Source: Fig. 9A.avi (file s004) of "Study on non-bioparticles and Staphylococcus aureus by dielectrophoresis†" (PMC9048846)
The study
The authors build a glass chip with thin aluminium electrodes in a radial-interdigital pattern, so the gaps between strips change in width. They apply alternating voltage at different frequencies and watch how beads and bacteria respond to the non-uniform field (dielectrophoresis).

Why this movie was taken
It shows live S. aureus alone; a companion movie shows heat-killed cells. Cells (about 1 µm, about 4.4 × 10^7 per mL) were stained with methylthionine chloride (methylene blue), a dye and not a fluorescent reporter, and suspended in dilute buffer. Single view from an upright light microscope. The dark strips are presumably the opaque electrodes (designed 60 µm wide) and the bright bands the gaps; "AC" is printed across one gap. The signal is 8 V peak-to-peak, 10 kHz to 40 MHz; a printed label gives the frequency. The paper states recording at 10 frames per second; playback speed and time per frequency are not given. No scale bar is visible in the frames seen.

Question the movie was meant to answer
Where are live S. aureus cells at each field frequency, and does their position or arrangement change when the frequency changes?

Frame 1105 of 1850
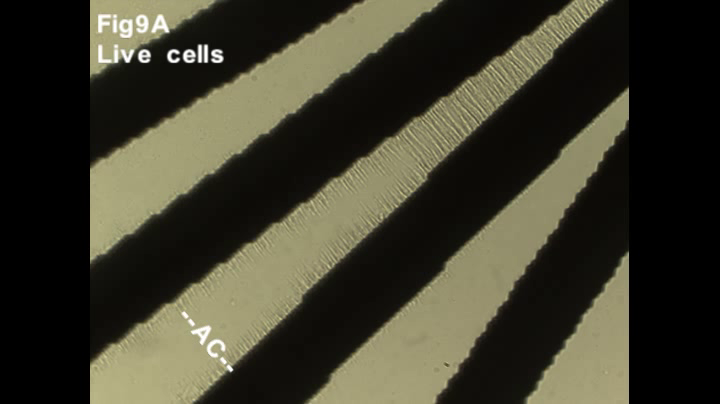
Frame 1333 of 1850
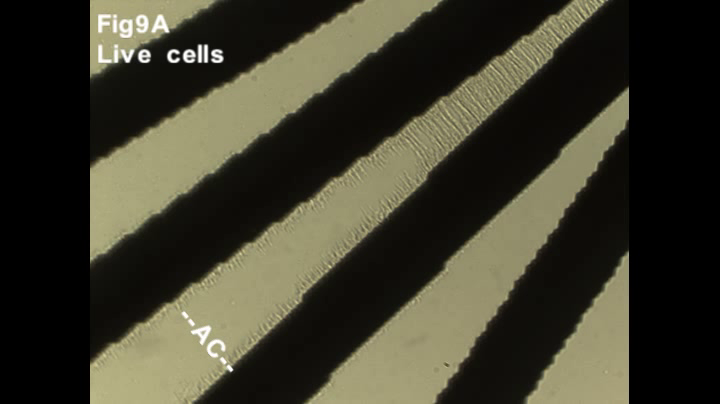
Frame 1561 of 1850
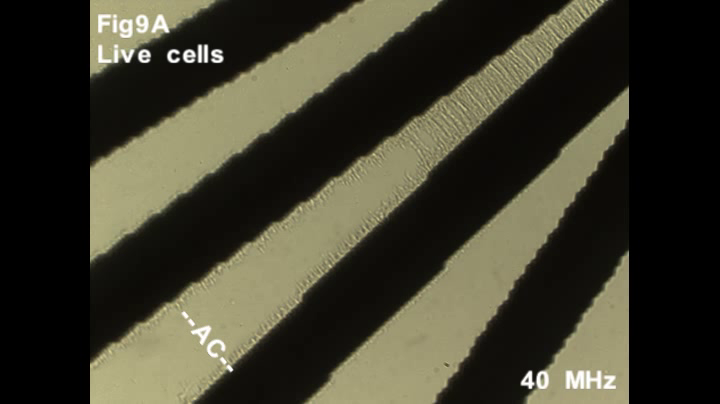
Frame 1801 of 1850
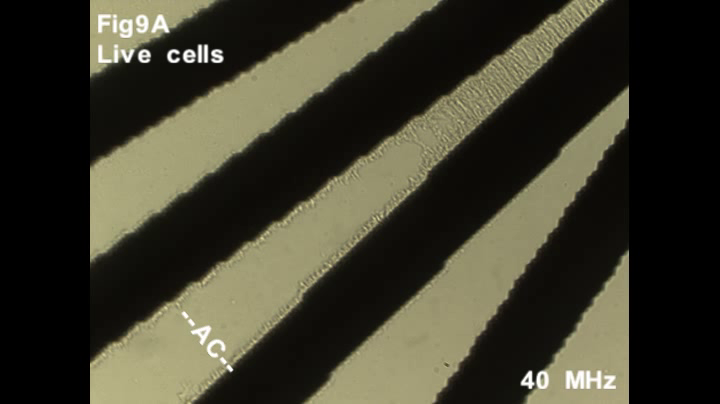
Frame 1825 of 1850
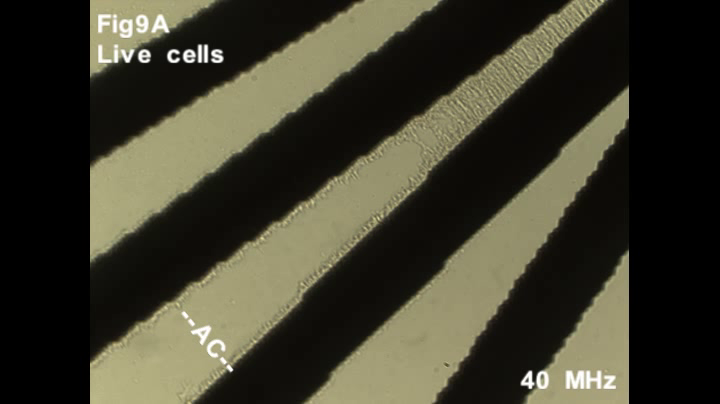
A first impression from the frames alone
At 40 MHz the cocci lose field alignment but stay joined as a tangled, porous mesh. Seen: straight parallel threads at the bridge front kink into a mesh with small rounded openings. Bristles in the wide gap become low matted rims. No visible cloud of single cells fills the channel. Established: chains held only by induced dipoles should lose cohesion as well as direction when polarisation contrast falls. Inference: contact formed during long confinement in chains (wall polymers, divalent ions, dye, or sticking to glass) may hold the cocci after the dipole force fades, so chaining could leave a lasting aggregate. Weak residual attraction or reduced voltage at 40 MHz remain possible.

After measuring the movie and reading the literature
Bacterial threads loosen at high field frequency
In one movie, straight threads of live S. aureus lose order from 10 MHz on and most at the widening edge of the bridge at 40 MHz, while no loose cells appear; a fading electrical attraction could explain this, and the movie cannot show whether the cells have stuck together.

The test that would decide the claim, switching the field off after short and long chaining, is in none of the 5 movies, and the voltage reaching the chip is not reported. What follows describes 1 live-cell movie; the cause is inference.

Live S. aureus in an alternating field line up into threads because each cell becomes an induced dipole. The first reader saw the threads become a tangled mesh at 40 MHz and suggested the cells had become glued while chained.

The loosening is real. At the bridge front, local anisotropy falls from 0.80 before the 10 MHz label to 0.64 when 40 MHz appears and 0.51 near the end; random texture gives 0.37. Drift, brightness and edge sharpness are steady. But over half of this loss comes before the 40 MHz label, and order stays 0.87-0.88 in the middle and narrow bridge. Rounded pores are visible by eye but the detector found one in 11 frames. A coccus covers about 1.3 pixels, so 'joined' cannot be seen.

The best explanation is a fading dipole attraction. The paper gives 40 MHz as the upper crossover of live cells and plots polarisation near zero there. Across 7 bridged positions, final order falls with gap width (rho -0.87) and total loss rises with it (rho 0.95), and my estimate of chain binding falls from 14 to about 3 kT across the bridge at a residual factor of 0.1. Four measurements speak against or limit this. Within the 40 MHz period alone the width trend is not significant (rho 0.54, p 0.22). Loosening began at 10 MHz, where the estimate still gives strong binding. Live cells in the Fig. 8 movie stay threaded at 40 MHz, 0 of 1 repeat. Packing also changes with width.

Gluing rests on the absence of loose cells. That absence is real: lumen spots fall to 4, while the same detector counts 124-186 in dead-cell frame 1301. But weak attraction also keeps cells in. Dead cells leave their bridge at 10 MHz after long chaining, so chaining did not permanently hold those heat-killed cells; the step falls between adjacent sampled frames, so its speed is unknown, and live walls may differ. Texture turnover does not separate the two ideas, being similar at 10 and 40 MHz.

Fig. 9A(d) pictures the state without describing it. The nearest opened paper, PMC4555105, shows chain clusters of inert spheres depending on dipole strength and mentions network-forming void phases. What is new is small: one unrepeated example in S. aureus.

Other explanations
1. Lasting cell-cell adhesion as main source of cohesion (about 10%). For: no loose cells. Against: residual alignment, and front texture still rearranges (correlation over ~124 frames 0.34 and 0.31). But similar turnover occurred earlier (0.31 at 1129-1253; 0.62 after shift correction versus 0.63 at 1505-1629), so it is not a clean test. Dead cells at 10 MHz leave the bridge between sampled frames 1073 and 1077 and singles are abundant later; that step may be an edit or a video update, so no dispersal speed is claimed, and heat-killed cells do not test live walls.
2. Sticking to glass or electrode edge (about 8%). For: dead-cell stubs persist at the lower edge to the end. Against for the bridge: texture changes.
3. Voltage loss at 40 MHz (about 10% alone, may add to the main explanation). Against total loss: Fig. 8 threads at 40 MHz.
4. Cell loss, settling or flow beginning at 10 MHz (about 5%). For: onset at 10 MHz, front texture s.d. falls 9.5 to 8.0 (mask includes edge halo).
5. Focus or compression (about 2%): steady edges; compression still limits pore shape.

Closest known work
PMC9048846 (opened): same movie and figure; pictures the state, does not describe or measure it.
PMC4555105 (opened): 0.8-1.0 um PMMA spheres in an AC field form chain-chain clusters as dipolar strength passes about 1, particles more mobile at low field; it also mentions an experimentally known network-forming 'void phase'. Same: chain order set by dipole strength, networks with voids without glue. Differs: synthetic, non-aqueous, field strength varied, not frequency.
PMC9279499, PMC8779967 (abstracts only): pearl-chain patterns of yeast or beads read out DEP force with voltage.
PMC5711812 (abstract only): permanent bead chains use an added bonding step.
PMC5371777 (opened by keyword): phytoplankton chaining; no match for reversal terms.
Left as new: only the observation of this loosening in live S. aureus near 40 MHz, in one movie.

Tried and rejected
First ROI covered every bright gap, discarded. Second ROI included edge halos, replaced by deeper erosion. One script failed. Frames 430-713 have low order with drift and possible focus change, not used as baseline. Pore detection gave one tiny void. My first draft said dead cells dispersed 'within 16 frames' and read the 40 MHz width grading as clear; the recheck does not support either, and both are withdrawn. Fig. 8 ROI x 450-500 holds a bead clump, not relied on.

